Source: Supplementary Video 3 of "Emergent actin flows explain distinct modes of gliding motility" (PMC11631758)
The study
The authors ask how actin and myosin, in a thin layer beneath the plasma membrane, are organised to power gliding of this single-celled parasite. They combine live imaging with a theoretical model.

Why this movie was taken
It is an example of speckle imaging, used to follow individual actin molecules in a live extracellular tachyzoite, by TIRF, which lights only a thin layer near the glass. The parasite expresses halo-actin at low level. Cyan: sparse labelling (10 pM Janelia Fluor 549), for single molecules. Magenta: denser labelling of the same protein (500 pM; far-red dye, called 647 in the caption, 646 in the methods), to show cell position. No drug is mentioned. One panel; the same clip, about 3 s long, plays three times, with letters (b, d, m) marking different molecules. Clock in min:s; scale bar 2 µm. Frame interval is not printed; the methods imply about 0.09 s. Which end is anterior is not labelled in the frames supplied.

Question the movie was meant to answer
How do individual actin molecules behave over time in a live parasite, and do they all behave alike?

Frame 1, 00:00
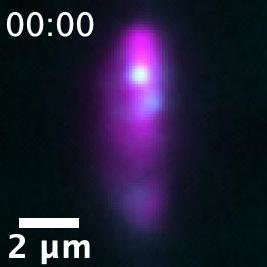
A Toxoplasma tachyzoite keeps its gliding motor in a gap a few tens of nanometres wide, between the plasma membrane and the inner membrane complex. From other work, myosin A is anchored to the inner complex and pulls on actin filaments that turn over fast; long thought to be always short, they can grow to tens of microns in vitro (PMC10902351). These filaments are coupled to surface adhesins, so driving actin and adhesins rearward moves the parasite forward. Much of its actin is thought to be unpolymerised, so a given molecule might diffuse as a monomer, ride in a moving filament or sit in a stationary one. Sparse halo-actin labelling is meant to tell these behaviours apart, while the denser label shows the cell.

The parasite lies lengthwise on the glass, about 7 µm long. Its dense actin signal is strongest toward one end, through local enrichment, closer contact with the glass, or both; this does not establish which end is anterior. About 1.7 µm from that end, sparse label forms a compact, bright spot, probably one actin molecule that stayed nearly still during the exposure, as expected if it is held in a filament. A dimmer, more spread signal lies about 1 µm away, and a faint haze near the opposite end; these could be faster-moving or out-of-focus molecules. One frame cannot reveal motion or direction.

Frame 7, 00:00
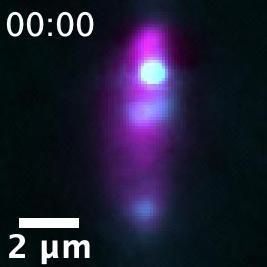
Over about half a second, the parasite's actin molecules separate into at least two behaviours. The bright spot persists about the same distance from the densely labelled end. It shifts sideways by roughly 0.4 µm, and that end swings the same way by about 0.25 µm, so the cell's own pivoting explains more than half of it and the rest may be local wobble. In other work myosin A moves filaments at about 4.6 µm/s in vitro (PMC10185354), enough to cover over 2 µm in this time, so this actin is probably held in a stationary filament or otherwise tethered. It also brightens markedly, mostly within one frame. The dense label around it rises by less than a tenth, so tilting closer to the glass is unlikely to be the whole cause; a second labelled molecule or a dye change could do the same, so calling it one molecule is less secure.

Another actin molecule appears near the tip, is seen about 0.4 µm farther back along the side, then is lost within about 0.2 s. It is still separate when the bright spot brightens, so its arrival did not cause that rise. Its path suits diffusion, but two positions cannot exclude transport. The dimmer signal stays in its region, making fast movement a less likely cause of its spread than defocus, and the opposite end's haze sharpens into a faint spot.

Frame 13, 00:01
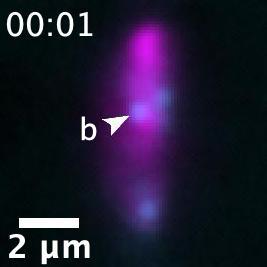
Several actin molecules stay held in place while the parasite itself does not glide. The molecule marked b remains within about 0.2 µm for roughly half a second; a freely diffusing monomer would probably leave that region within a frame or two, so b is probably bound in a stationary filament. A molecule near the opposite end also holds its place.

The bright spot disappears between consecutive frames, about 0.09 s, while the dense label around it persists, so that end has not lifted off the glass. Such one-step loss suits bleaching of a single dye and strengthens the one-molecule reading, although release and rapid diffusion could look similar.

The spread signal I attributed to defocus now resolves into b and a neighbour about 0.9 µm away. The neighbour shifts roughly 0.4 µm toward the densely labelled end, then stops, too brief to establish motor transport. Another molecule appears farther back along the side for about 0.2 s without clear displacement, so its brief visibility alone does not show diffusion.

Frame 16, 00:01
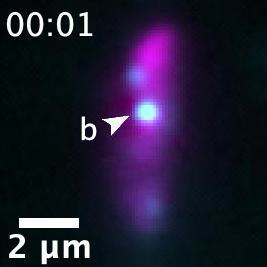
Actin at b stays held while signals around it change, so bound and more mobile or transient molecules seem to coexist beneath one membrane. Over roughly 0.3 s, b keeps its position along the cell. It shifts about 0.2 µm sideways as the densely labelled end swings the same way, so cell movement can account for that, and binding in a stationary filament remains likely.

The b signal jumps several-fold within one frame, without a matching local rise in dense label. That favours a second labelled actin arriving there or a dye change, though a small approach to the glass could contribute. Meanwhile its neighbour fades and another molecule appears on the opposite flank. Slight rolling of the cell could cause both, as could molecules diffusing out of and into view.

The molecule near the opposite end is less fixed than I described: it shifts about 0.3 µm toward that end, then back while dimming. This reversal does not suit steady motor transport, and suggests wobble or local diffusion.

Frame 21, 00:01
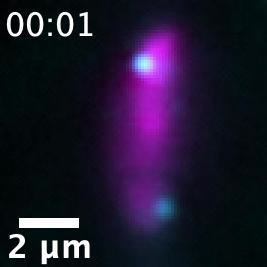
The actin at b keeps its place along the cell for nearly 0.4 s, supporting capture in a stationary filament, then its bright signal is lost within about 0.09 s. In that frame the densely labelled end draws back by about 0.1 µm, dims by roughly a sixth and swings sideways, as if the parasite rocks. Dense label beside b barely changes, so lift-off there is unlikely. One-step loss suits bleaching of one dye, or release and rapid diffusion. It weakens my earlier suggestion that two labelled actins shared the spot, unless both were carried off together.

As b vanishes, a bright actin signal appears about 1.6 µm nearer the densely labelled end. If this were b, it would need about 18 µm/s, too fast for myosin transport but possible by diffusion. More simply, it is the nearby flank molecule. This first wandered back and forth by 0.1 to 0.2 µm per frame, then shifted about 0.4 µm toward that end, then another 0.2 µm as it brightened; the swing of that end accounts for much of the last step. Such an irregular path suits slow or hindered diffusion better than steady transport, though a short motor-driven pull is possible.

Near the opposite end, actin shifts about 0.3 µm toward one flank, then 0.6 µm toward the other, slowing as it brightens. This suggests local diffusion followed perhaps by capture, though cell rolling could contribute.

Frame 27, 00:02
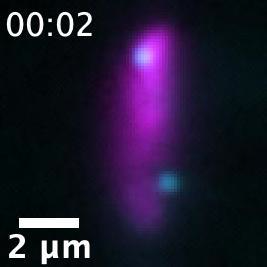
An actin molecule near the opposite end now makes the movie's best candidate for motor-driven transport. It holds nearly still for about 0.2 s, then moves nearly 1 µm along one flank toward the densely labelled end. All four consecutive steps go the same way, though unequal, the last being shortest. The average, about 2.7 µm/s, is somewhat over half the in vitro speed of myosin A, as expected if it pulls a filament against some load. The opposite end stays in place and rolling would shift the molecule across the cell, so neither explains this. Diffusion could produce so short a run, but less readily. My earlier "local diffusion, perhaps capture" now looks incomplete: capture may have been followed by transport. Without knowing which end is anterior, I cannot call it rearward.

The actin near the densely labelled tip instead dims, shifts about 0.4 µm inward and tipward, stays visible as a weak spot, then returns toward the flank and brightens. Over the same time that end dims further and recovers, and swings back by about 0.25 µm, so the parasite's rocking supplies part of both the return and the brightening. The molecule still moves relative to the cell, and its reversal suits diffusion more than steady transport; a second molecule arriving is also possible.

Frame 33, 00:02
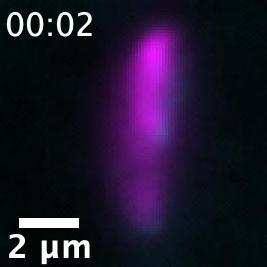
The actin molecule on the flank keeps travelling toward the densely labelled end, which greatly strengthens the case for motor-driven transport. It makes five more steps, all the same way, covering about 1 µm in 0.45 s (roughly 2.3 µm/s). With the earlier run, that is nearly 2 µm without a reversal, while the parasite itself stays in place. Such persistence is unlikely for diffusion and fits an actin filament pulled by myosin A, though the motor is not seen here. The slowing I noted earlier was therefore not a stop.

In the last frame a dim, stretched signal lies another 0.7 µm ahead. If it is the same molecule, the step implies about 8 µm/s, faster than myosin A moves filaments in vitro, so it may have been released and begun diffusing. A different molecule could also account for it.

The bright actin near the dense tip vanishes within one frame while dense label remains, again suiting bleaching or release. Afterwards a faint, diffuse sparse-label signal shifts from frame to frame along the flank between that end and mid-body. This probably comes from fast-moving actin, perhaps the released molecule or others, and makes it easier for a different molecule to explain the stretched signal ahead of the run.

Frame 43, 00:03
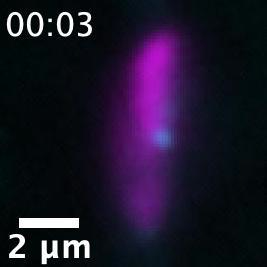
The flank actin's run toward the densely labelled end has stopped, and the signal there now looks confined. At first two faint signals lie along the flank, one where the run reached and one about 0.8 µm farther on; the farther one fades within a frame. Two molecules, or one moving fast during the exposure, could produce this, so the identity of the remaining signal is uncertain. It hops about 0.25 µm sideways and back, then drifts roughly 0.2 µm toward the opposite end over about 0.3 s, or longer because blank frames precede the last picture. At its earlier 2.3 µm/s it would have advanced at least 0.6 µm. It becomes compact and bright by the last frame, as expected if it is slowing or being captured in a stationary filament, though moving closer to the glass or a second labelled actin arriving could add brightness. A freely diffusing monomer would probably have left, so my suggestion of release and diffusion now needs at least prompt recapture.

The dense tip dims by about a quarter and draws back by roughly 0.2 µm, repeating its brief withdrawal at 00:01. The rest of the cell keeps its dense label, so this is probably tilting from the glass rather than bleaching; it could account for part of the actin's backward drift. The opposite end barely moves, so the parasite still does not glide.

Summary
Toxoplasma glides with a thin motor layer beneath its plasma membrane. From other work, myosin A, anchored to the inner membrane complex, pulls actin filaments coupled to adhesins. Here individual halo-actin signals behave differently within one parasite. At 00:00 one bright actin stays nearly fixed relative to the cell, then vanishes in one step before 00:01, suiting bleaching or release. Actin at b holds its position, probably in a stationary filament, until it too is lost within a frame at 00:01. From 00:01 a flank molecule, marked d on replay, wanders irregularly toward the densely labelled end and partly back. From late 00:01 into 00:02 actin near the opposite end, marked m, pauses, then travels nearly 2 µm along one flank toward the densely labelled end, at about 2.5 µm/s. This fits motor-driven transport; myosin A moves actin at about 4.6 µm/s in vitro (PMC10185354). A faint, fast step may follow; by 00:03 the flank actin is confined, about 2.5 µm from where the run began. The densely labelled end rocks, dimming and drawing back around 00:01 and again by 00:03, but the parasite does not glide.

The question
The actin molecules do not all behave alike. The replays mark three examples, b, d and m, which probably stand for bound, diffusing and moving, though the letters are not spelled out in the frames. The clearest contrast is between actin that stays put (the bright spot at 00:00, b at 00:01) and m, which advances for nine steps without a reversal. One molecule may also change behaviour, pausing, running and stopping by 00:03, but the link across its last fast step is weak. Diffusion is least secure: d reverses, but the cell's rocking supplies part of its motion, and its net drift toward the densely labelled end is fairly persistent for a time. A free monomer should move too fast to leave a compact spot, so d is at least hindered. Neither polymerisation nor myosin is seen directly, and one parasite over 3 s cannot give the proportions of each behaviour.

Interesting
1. Actin is transported while the parasite stays in place. Its filament may be poorly coupled to adhesins, or forces elsewhere may cancel. I am fairly sure of the movement, unsure of the cause. Imaging actin with a labelled adhesin, and comparing myosin A-depleted parasites, would test this.

2. The persistent run goes toward the densely labelled end. If that end is anterior, this actin moves opposite to the rearward flow expected for forward gliding, so filament direction may vary locally. If it is posterior, the run is the expected one; in stimulated extracellular parasites filaments travel from the apex to collect at the basal end, needing myosins H and A (PMC6372287). I am sure of the direction within the cell, but not of its polarity. An apical marker and many tracks would settle this.

3. Beside b, dense label forms a modest patch mid-body that is present before b brightens and outlasts it, at least into 00:02. It might be a site that retains or assembles actin, but closer membrane contact is equally plausible; my confidence is low. A membrane marker, variable-angle TIRF and mapping of actin dwell times could separate these.

